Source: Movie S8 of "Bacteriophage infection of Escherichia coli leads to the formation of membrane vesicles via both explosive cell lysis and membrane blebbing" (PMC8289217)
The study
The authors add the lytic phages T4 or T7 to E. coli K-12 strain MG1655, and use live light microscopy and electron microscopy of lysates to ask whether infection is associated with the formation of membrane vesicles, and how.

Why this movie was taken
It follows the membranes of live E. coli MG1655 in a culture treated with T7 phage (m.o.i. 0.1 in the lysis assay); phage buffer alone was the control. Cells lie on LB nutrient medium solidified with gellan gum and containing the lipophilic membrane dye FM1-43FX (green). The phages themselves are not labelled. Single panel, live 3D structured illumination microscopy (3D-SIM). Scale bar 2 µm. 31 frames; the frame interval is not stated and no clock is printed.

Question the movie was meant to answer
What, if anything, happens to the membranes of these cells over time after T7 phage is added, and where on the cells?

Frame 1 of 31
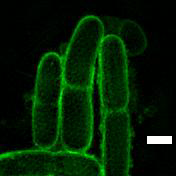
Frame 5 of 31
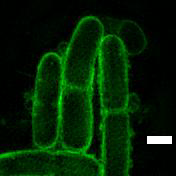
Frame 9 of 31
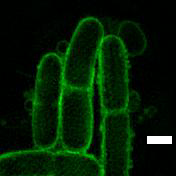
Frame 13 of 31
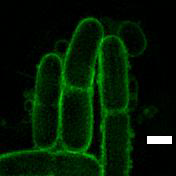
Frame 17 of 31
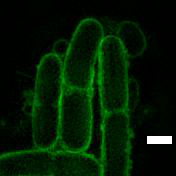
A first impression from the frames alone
A row of vesicles builds up at one early division site while the ingrowths fade. Seen: faint membrane beside the ingrowth closes into a ring by about frame 9. A second ring joins near frame 20 and a third near frame 27, and the oldest ends as the largest. The paired ingrowths inside the cell become faint after about frame 19. Inference: one weak place in the envelope may make vesicles repeatedly, and a stalled or regressing septum could supply the membrane or the unfinished wall. Known from other work: T7 Gp0.4 blocks FtsZ polymerisation, which could abort an early septum. The link between fading ingrowths and gained rings is a correlation in one cell.

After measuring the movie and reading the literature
Bubbles gather at one bacterium's probable division site
In one minute of filming, one phage-treated E. coli cell shows two small membrane rings joining a faint one already there beside a probable early division site; the inner membrane spots there also dim, mostly through dye loss, and no link between the two is shown.

What is missing comes first. The movie has no label for phage, FtsZ or outer membrane and shows one plane. It cannot show that this cell is infected, that its inner spots are a septum, or where the ring membrane comes from. The finding rests on 1 cell.

A bacterium about to divide builds a cross-wall at its middle. The first reader saw rings accumulate beside two inner mid-cell spots that faded, and proposed a failing cross-wall feeding vesicles.

The rings are real. Ring 1 is faint from the start, ring 2 persists from frame 19, ring 3 is clear from 26-27. They lie beside spots at the measured cell midpoint. Outside signal rises while the wall loses 40%, so bleaching cannot make them. But a membrane patch is there at frame 1, jumps at frames 22-23, and ring 3 emerges where it lay.

The fading is mostly dye loss. Beyond it, the left spot weakens after frame 18, more than any of 15 overlapping off-site rows. The right spot rises, then falls after frame 25, and off-site rows vary as much. Septa elsewhere keep contrast. So the two spots do not fade together. Ring 1 precedes both changes, and frame-to-frame changes are unrelated. Left-spot weakening does fall beside the first detection of ring 2; that is one coincidence.

Panel matching puts all 31 frames at 60 s. Gp0.4 does block FtsZ, but that is not evidence of a septum lost within seconds.

I favour outer-membrane blebbing and rearrangement at a pre-existing mid-cell patch, at about 55%. Debris from lysed neighbours is a serious rival, about 35%: in S6 lysis membrane turns into rings on a neighbour's flank.

Preference for division sites is untested. By eye, 5 of 7 clear rings in S8 touch a septum or mid-cell at some time, but only 1 of 5 in S7, giving 6 of 12, and one S8 bleb slides along the flank. Buffer cells in Fig. 3b show ingrowths without visible rings, but that is a still.

The paper reports blebbing in this field and Fig. 4b shows the cluster without an arrow; it does not discuss division sites in what I read. Division-site vesiculation is known in tol-pal mutants, and serial release at one division plane in Dinoroseobacter. What remains is a one-cell new case of a known kind.

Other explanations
1. Debris of a lysed neighbour, already stuck here, rounding up or moving into focus: about 35%. For: patch at frame 1, jump at 22-23, loose specks and a faint ghost sphere nearby; in S6 lysis membrane becomes rings on a neighbour's flank within seconds. Against: ring 1 stays through the movie; gradual gain at one mid-cell place.

2. Septum regression, perhaps by Gp0.4, feeding vesicles: about 5%. For: Gp0.4 blocks FtsZ assembly; left spot changes after frame 18, as ring 2 is first detected at 19; both spots are dimmer at the end. Against: ring 1 precedes the change; the right spot changes later (after 25) and is within off-site variation; no frame-to-frame correlation (rho 0.16, p 0.39); only 60 s.

3. Focal drift as sole cause: about 5%. Against: finished septa hold contrast, outside signal rises. It could still explain the spot changes; neighbouring planes are not available.

4. Bleaching: explains most raw fading, not the extra left loss.

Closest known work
Nearest opened: PMC7901474 (passages): Dinoroseobacter shibae releases vesicles one after another at the division plane of a cell whose division appears halted, over 13 h, staying attached. Same pattern; differs in species, no phage added, hours not a minute.

PMC8289217 (opened; source): same movie and blebbing; no link to division sites.

PMC7391070 (opened, passages): tol-pal mutants bleb and hypervesiculate at division sites; mutants, not phage.

PMC5533458 (opened, one passage): Tol-Pal-deficient cells shed vesicles preferentially at the division site.

PMC9372555 (opened, passages): T7 Gp0.4 inhibits FtsZ in K12, multi-ringed filaments; gene transcribed about 2 min after infection.

PMC13423816 (opened, passages): Gp0.4 sequesters FtsZ.

PMC7066135 (opened, search words not matched; abstract only): Pal stabilises outer membrane in constriction.

PMC4834629 (not opened; abstract): vesicles from explosive lysis in Pseudomonas.

Left as new: only the position, next to a probable early division site, in one phage-treated E. coli cell.

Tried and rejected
Reading fade from raw brightness: rejected, wall loses 40%. My earlier statement that the right spot hardly changes: narrowed, it rises and then falls after frame 25, within off-site variation. Paired, simultaneous fading: not supported (change points 18 and 25). Steady ring-1 growth: not supported. Row-80 spot as fading control: 0.89, too noisy. Detector counts alone: rejected for false hits in cytoplasm. Ring-spot coupling: whole-series rho -0.66 left, -0.01 right, gone after differencing (left tested). Mid-cell preference: 6 of 12, not tested against chance. The S7 bleb's outside signal peaks at about frame 10 in a fixed strip (0.45, later 0.3), so the growth claim there rests on the images.

